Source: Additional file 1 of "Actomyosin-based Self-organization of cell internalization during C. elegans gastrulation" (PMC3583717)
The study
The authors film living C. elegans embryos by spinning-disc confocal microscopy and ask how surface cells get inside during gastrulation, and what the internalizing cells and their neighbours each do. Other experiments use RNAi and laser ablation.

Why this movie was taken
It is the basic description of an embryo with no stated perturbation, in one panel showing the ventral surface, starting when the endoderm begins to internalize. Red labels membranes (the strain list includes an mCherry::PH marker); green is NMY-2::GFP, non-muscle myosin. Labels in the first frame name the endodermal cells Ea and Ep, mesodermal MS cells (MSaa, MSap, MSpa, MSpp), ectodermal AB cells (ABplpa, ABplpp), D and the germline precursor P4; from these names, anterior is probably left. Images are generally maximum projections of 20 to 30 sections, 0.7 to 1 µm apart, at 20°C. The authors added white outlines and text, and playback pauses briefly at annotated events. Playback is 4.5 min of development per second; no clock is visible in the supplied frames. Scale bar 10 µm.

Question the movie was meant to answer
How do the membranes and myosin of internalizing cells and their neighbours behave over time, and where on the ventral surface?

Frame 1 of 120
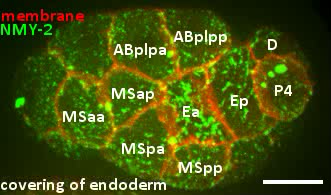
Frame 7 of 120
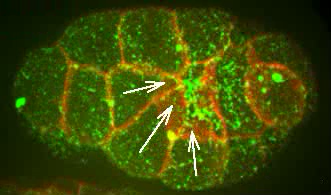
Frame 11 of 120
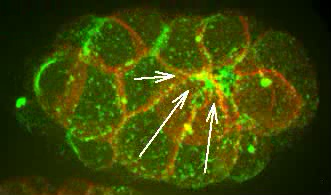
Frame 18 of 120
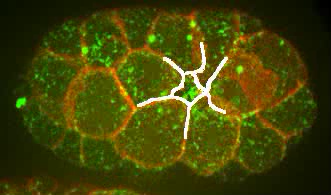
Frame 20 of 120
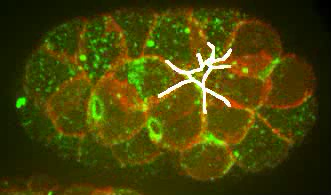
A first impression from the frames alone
Covering cells send membrane-rich, myosin-poor fronts over an apex with central myosin, with no obvious purse-string. The frames show NMY-2 concentrated inside the Ea and Ep apices. The MS edges bordering the gap are broad, membrane-rich and NMY-2-poor, and MSap stretches to a point while its rear border stays nearly fixed (frames 1-7). A purse-string should instead give a continuous myosin ring at the margin. Inference: closure combines a central contractile network with centripetal extension of neighbours. The fronts look widest on the MSp (right) side, and the AB cells opposite show no comparable front, so extension may be cell-specific. Slanted contacts flattened by projection remain an alternative.

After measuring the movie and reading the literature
Neighbours slide over sinking gut cells, no purse-string
In one worm embryo, three mesodermal cells spread over two sinking gut cells with no continuous myosin ring seen at the gap's rim in three of three measurable frames; the broad red zones are probably covering cells lying on a gut cell, and the source paper already reports this process.

The cause cannot be tested in this movie: there are no z-planes, mosaic labels or perturbation, and all pixel counts come from one embryo. AB fronts were judged by eye only.

At the start of worm gastrulation two gut precursors, Ea and Ep, leave the ventral surface and mesodermal (MS) neighbours close over them. The first reader saw red, myosin-poor fronts, a myosin-rich apex and no drawstring.

The missing ring holds up where it could be tested. With one statistic for both, the gap rim beat its inside and its outside in only 1, 3 and 4 of 12 sectors in frames 6-8, no better than random ellipses (median 0.33), while two cytokinetic rings scored 9 of 10 each. Against this, the rim is brighter than the outside alone in 5, 9 and 8 of 12 sectors, so the rim is not dark. Frames 1-5 are one held image, and frames after 8 were not measured.

Fronts are redder than the body of the same cell in 9 of 9 cell-frames. "Myosin-poor" fits less well. Fronts are dimmer than the open apex in 8 of 9, yet clearly brighter than their own cell bodies in 6 of 9, including MSap in all three frames. Six of nine traced edges outshine the covering-cell side by 15 levels or more; five of nine are still dimmer than the apex side. The paper reports NMY-2 and F-actin at extension tips.

"Membrane-rich" is probably mostly geometry. By frames 12-15 the red zone is one disc across MSpa and MSpp: redder inside than outside in 39 of 40 sector-frames, with its edge at 34-42 pixels in 35 of 40. One covered cell beneath would give this. Published x-z sections and reconstructions show that overlap. Against it, a similar check on P4 over Ep was ambiguous, and the disc's fading by frames 17-18 is unexplained. That the disc is the Ea-MS contact is inferred.

MSap's tip moves about 3 um by frame 7 with little rear movement, but the rear follows later. AB cells extend too, after mitosis, and do so in pop-1 RNAi embryos.

The interpretation is the source paper's own headline. It contrasts Ea/Ep with the cable at ventral enclosure and shows that ablating the Ea/Ep cortex stops advance; whether neighbours also push is not settled here. A commentary repeats the point. Nothing is left as new.

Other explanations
1. Only tilted contacts flattened by projection, no extension. For: projection gives the brightness, and the MSap/ABplpa band is probably such a contact (inference). Against: published x-z tongues and MSap tip travel. About 5% as the whole account.
2. Purse-string at the margin. For: rim brighter than outside in 5, 9 and 8 of 12 sectors and one very bright segment (202). Against: both-sides test 1, 3 and 4 of 12 versus 9/10 and 9/10 in true rings, no better than random ellipses; authors detected no cable, and show one at ventral enclosure. About 4%. F-actin-only ring: not measured here; Fig. 6A viewed, none marked.
3. Local PH-marker enrichment or ruffling in MS fronts. For: actin-rich tips in Fig. 6A, unclean P4 test. Against: shared disc, 35 of 40 sectors. About 15% as a contributor.
4. MS-specific capacity, AB never extend. Against: AB, Da and P4 extend; AB cells extend in pop-1 RNAi; AB cells dividing and retracting extensions in Fig. 5A. About 3%.

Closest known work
PMC3583717 (source; opened, text and all figures): same movie, observation and interpretation; it adds tip NMY-2/F-actin, later AB extensions and ablation. Nothing is left as new. PMC3527222 (commentary, opened in passages): no circum-apical bundles, MS and P4 extensions plus actomyosin pulses. PMC10081768 (opened in passages, introductory part only): E apical constriction via junction coupling; covering fronts not seen in those passages. The source credits MS extension over endoderm to its refs 10 and 21, not opened.

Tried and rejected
First ring control (best-fit rim minus inside) was not the statistic used on the gap; replaced by the identical test in a check. Kymographs were contaminated by arrows and rotation. Fixed MSpp patches were unreliable in f12-14 (midbody spot). Peak-NMY-2 tracking landed on the midbody spot in f6 and f8. P4/Ep overlap test ambiguous. Three searches did not return the Arp2/3 or preexisting-contractions papers.

